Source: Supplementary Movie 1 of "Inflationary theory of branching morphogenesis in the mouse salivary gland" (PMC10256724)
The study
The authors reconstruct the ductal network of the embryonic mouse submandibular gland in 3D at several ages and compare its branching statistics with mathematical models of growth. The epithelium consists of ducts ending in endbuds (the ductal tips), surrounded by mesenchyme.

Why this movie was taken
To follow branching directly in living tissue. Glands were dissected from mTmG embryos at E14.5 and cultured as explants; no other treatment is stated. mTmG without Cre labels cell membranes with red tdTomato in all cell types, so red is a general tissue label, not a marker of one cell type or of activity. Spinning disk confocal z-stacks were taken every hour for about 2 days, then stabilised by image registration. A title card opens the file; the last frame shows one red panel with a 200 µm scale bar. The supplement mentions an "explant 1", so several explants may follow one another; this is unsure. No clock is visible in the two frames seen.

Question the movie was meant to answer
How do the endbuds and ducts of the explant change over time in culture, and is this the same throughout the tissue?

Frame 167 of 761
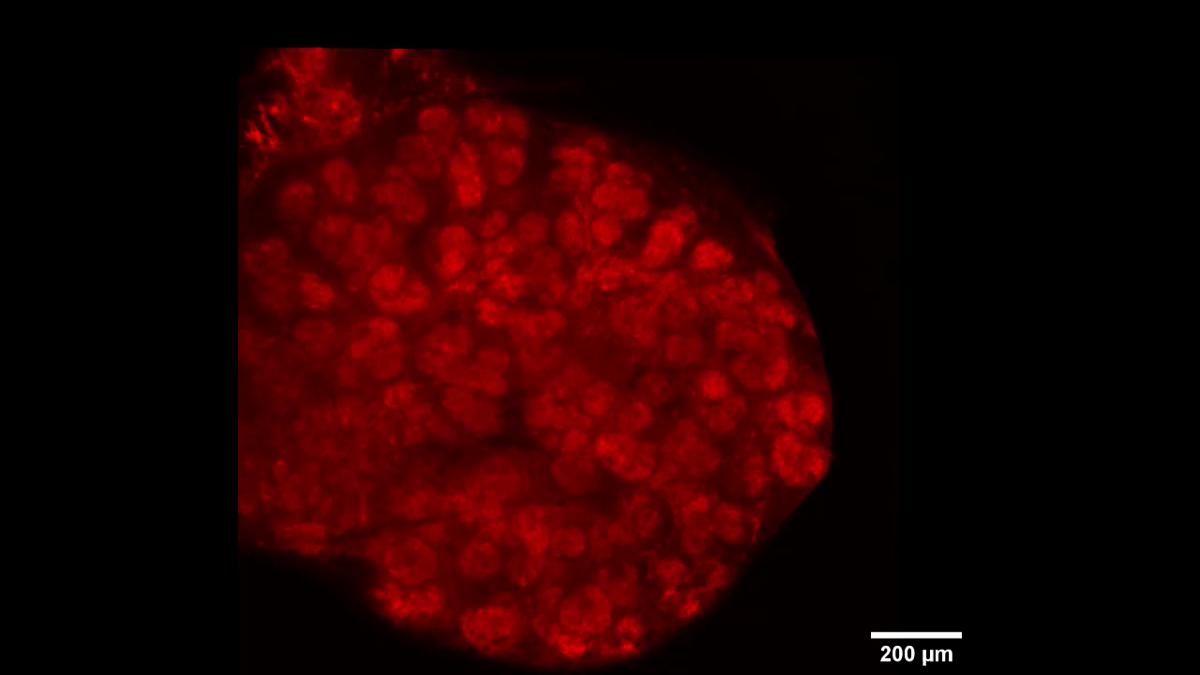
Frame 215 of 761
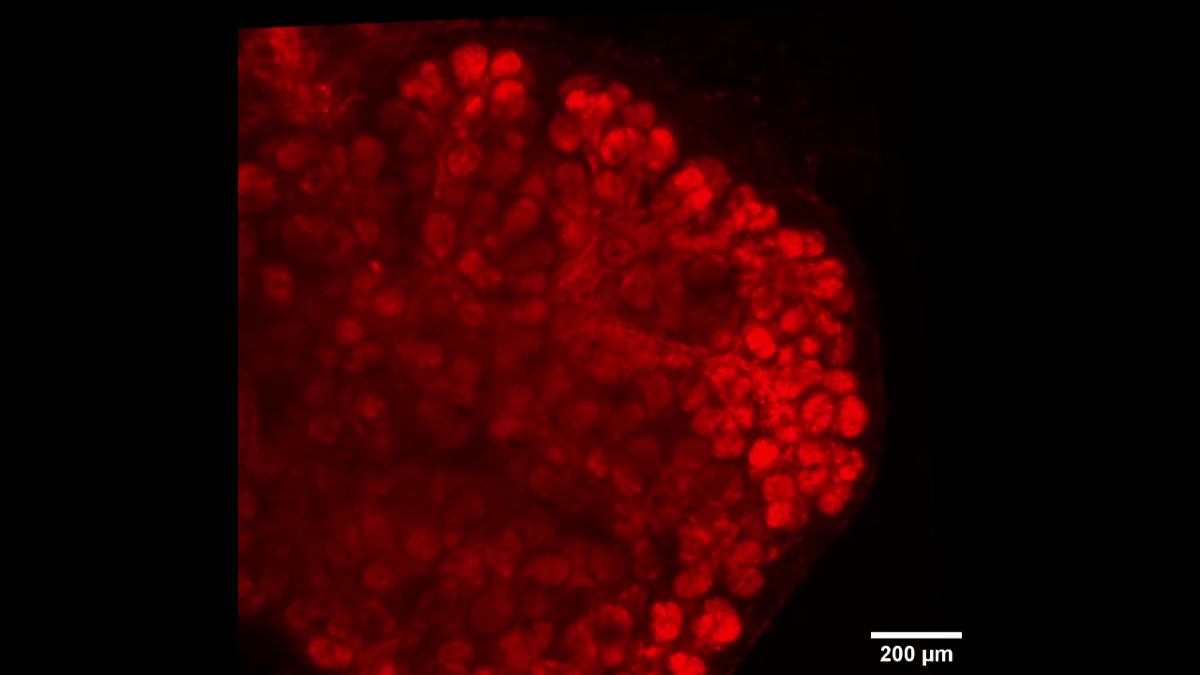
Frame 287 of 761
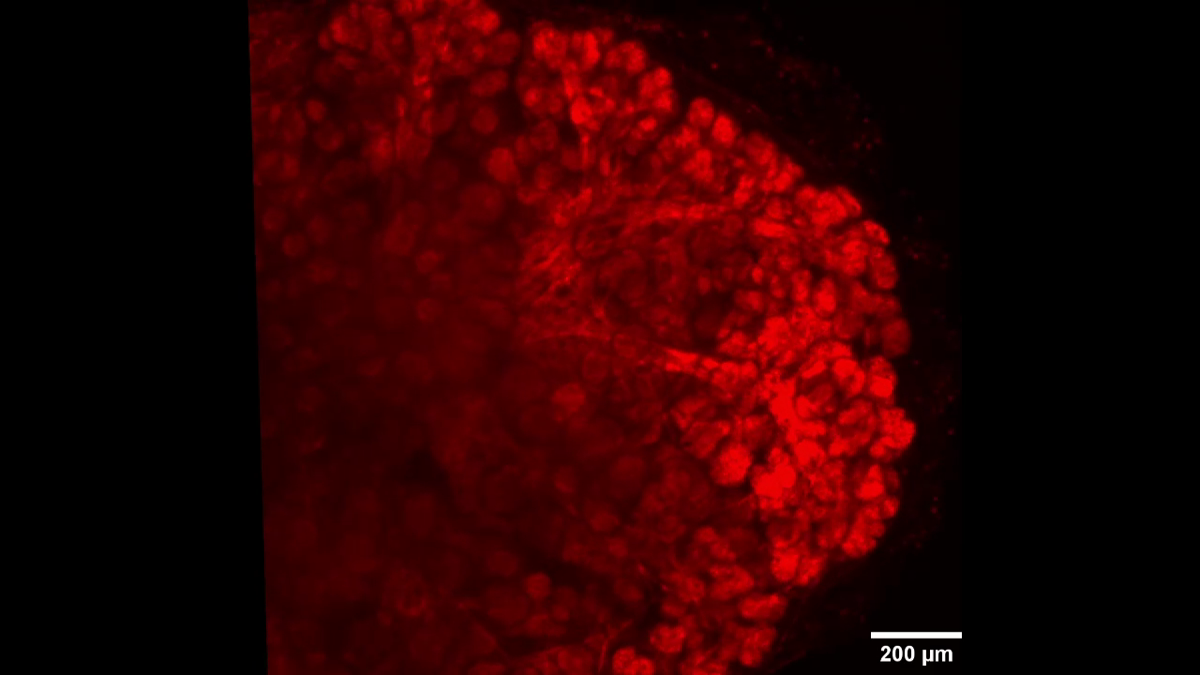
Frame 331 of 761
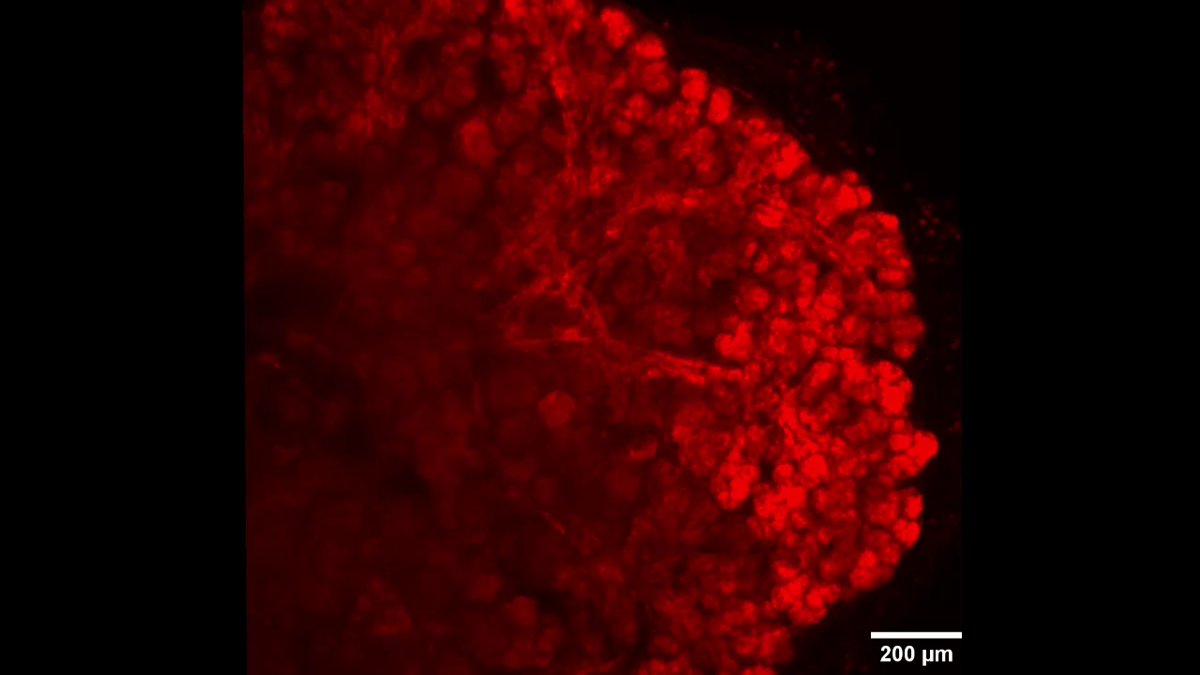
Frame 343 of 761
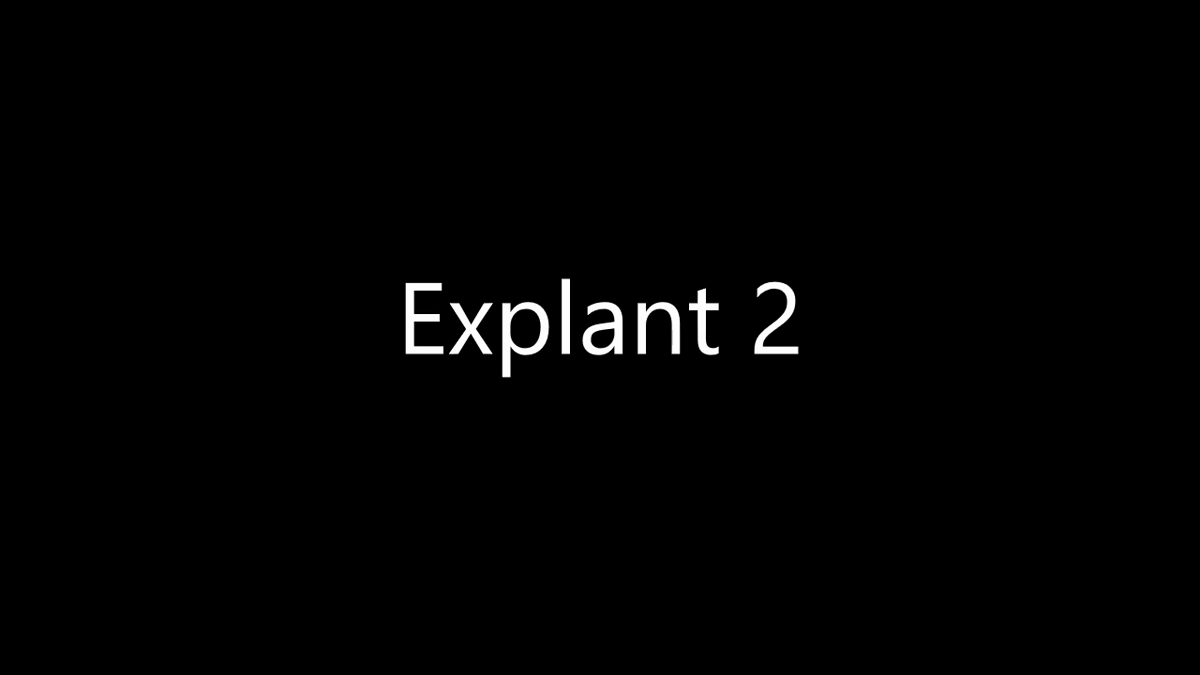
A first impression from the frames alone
The whole tree dilates: interior buds separate about as much as marginal buds while visible clefting is concentrated at the edge. Seen: interior buds move apart by roughly 11-25% per followed stretch in the three glands, about as much as marginal buds, yet rarely gain clefts. Marginal lobules gain many smaller buds. A gland growing only by adding tips at an advancing front would leave interior spacing nearly fixed. Inference: two processes run together, a tissue-wide expansion that stretches distances between existing branches and persistent splitting at favoured tips. Expansion could keep opening room and limit crowding without each tip having to sense its neighbours. Explant flattening is the main alternative and could explain some or all of the dilation.

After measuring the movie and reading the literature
Cultured salivary glands spread throughout, not only outward
In all three cultured embryonic salivary glands, seen from above, tissue deep inside stretched by roughly a third over 37 hours, faster at the edge only in about the first 12 hours; the paper already proposes such tissue-wide expansion, and the movie cannot separate growth from flattening.

What this movie cannot settle comes first. It has no depth axis, so growth and flattening cannot be separated. Splitting of buds could not be counted, because my bud counter gained as many 'buds' from enlarging one image as from the real movie. Whether extra room releases crowded tips is not tested.

What can be seen is movement. A gland that grew only by adding tips at its edge would leave its older tree in place. These glands do not. In 3 of 3 explants, tissue more than 350 um inside the edge stretched linearly by 1.43, 1.38 and 1.32 times in 37 h; the outer 100 um stretched by 1.57, 1.56 and 1.51. A second method, matching patches at different magnifications, gave about 1.3-1.4 deep and 1.5-1.6 at the margin, and read known magnifications correctly in 12 of 12 controls. Image registration left panel edges perpendicular, with little room for rescaling, in the two explants where this was testable.

The first reader's 'about as much' depends on time. For 12 h the margin outpaced the deep tissue in 3 of 3 explants, narrowly in explant 1. From 12 to 37 h there was no difference in 3 of 3. Over the whole movie the difference is clear in only 1 of 3. Interior expansion also slowed in 3 of 3 by flow, but clearly in only 1 of 3 by patch matching. Marginal tracks are the least reliable.

Edge-biased clefting is visible by eye and in the authors' traced example from this explant; it rests on that, not on a count of mine.

The best account is growth of epithelium and mesenchyme together across the gland, with splitting favoured at the edge. The authors' EdU data fit: central buds, ducts and mesenchyme all cycle. Flattening is a serious rival, especially for the early edge-weighted burst. ROCK-inhibited salivary explants widen while thinning, so width alone is not growth.

The source paper already makes this claim. Inflation is its title idea, fitted at 0.0135-0.014 per h from gland diameters, and it reports that peripheral buds branch more than submerged ones. Its figures on cultured explants show trees and branch statistics, and the other two movies are simulations.

What is left is a direct strain measurement. Late in-plane expansion deep inside, 0.69-0.92% per h, is below the in vivo diameter rate and gives no sign of accelerated expansion in culture, unless the glands also thicken unseen. The finding is partly confirmed, already in print, and of modest interest.

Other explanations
1. Flattening or settling of the explant (about 25% as main cause; not excluded). For: early burst, strongest at the edge in 3 of 3. Against: expansion continues at 0.69-0.92 %/h deep over hours 12-37, though slow flattening could do this too. Missing test: thickness.
2. Relaxation after release from confinement, as the paper suggests for culture: fits the early burst; about 10%; untested.
3. Registration rescaling: <3%; edges checked in 2 of 3 explants.
4. Tracking artefact or changing focal layer: <5% for the sign of the dilation, given controls and a second method; larger for exact marginal values.
5. Advancing-front growth with fixed interior spacing: rejected in projection in 3 of 3.

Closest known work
Nearest: PMC10256724 (source, opened): same inflation plus peripheral branching; it infers expansion from fixed-gland diameters, EdU and branch statistics. What is left: a direct in-plane strain measurement with its time course. PMC3293912 (passages opened): ROCK-inhibited salivary explants get wider but thinner with fewer cells, showing that width can rise by thinning; no tracking. PMC5954160 (passages opened): cleft formation by differential growth in the outer layers of each salivary bud; about single buds, not position in the gland. PMC4299504 (passages opened): branch points move in cultured kidney; different organ, no uniform dilation. Other papers were search hits only.

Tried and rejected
Blob counting for bud splitting: failed its zoom control. Area masks from blurred seed density: saturated, replaced by triangulation. First strain maps: seeds piled on panel borders, removed. Late marginal per-step rates: poor calibration. My earlier statement that deep strain is 70-80% of marginal over 37 h is withdrawn as a firm result: the difference excludes zero in only 1 of 3 explants. First flow run gave no output and was completed later.

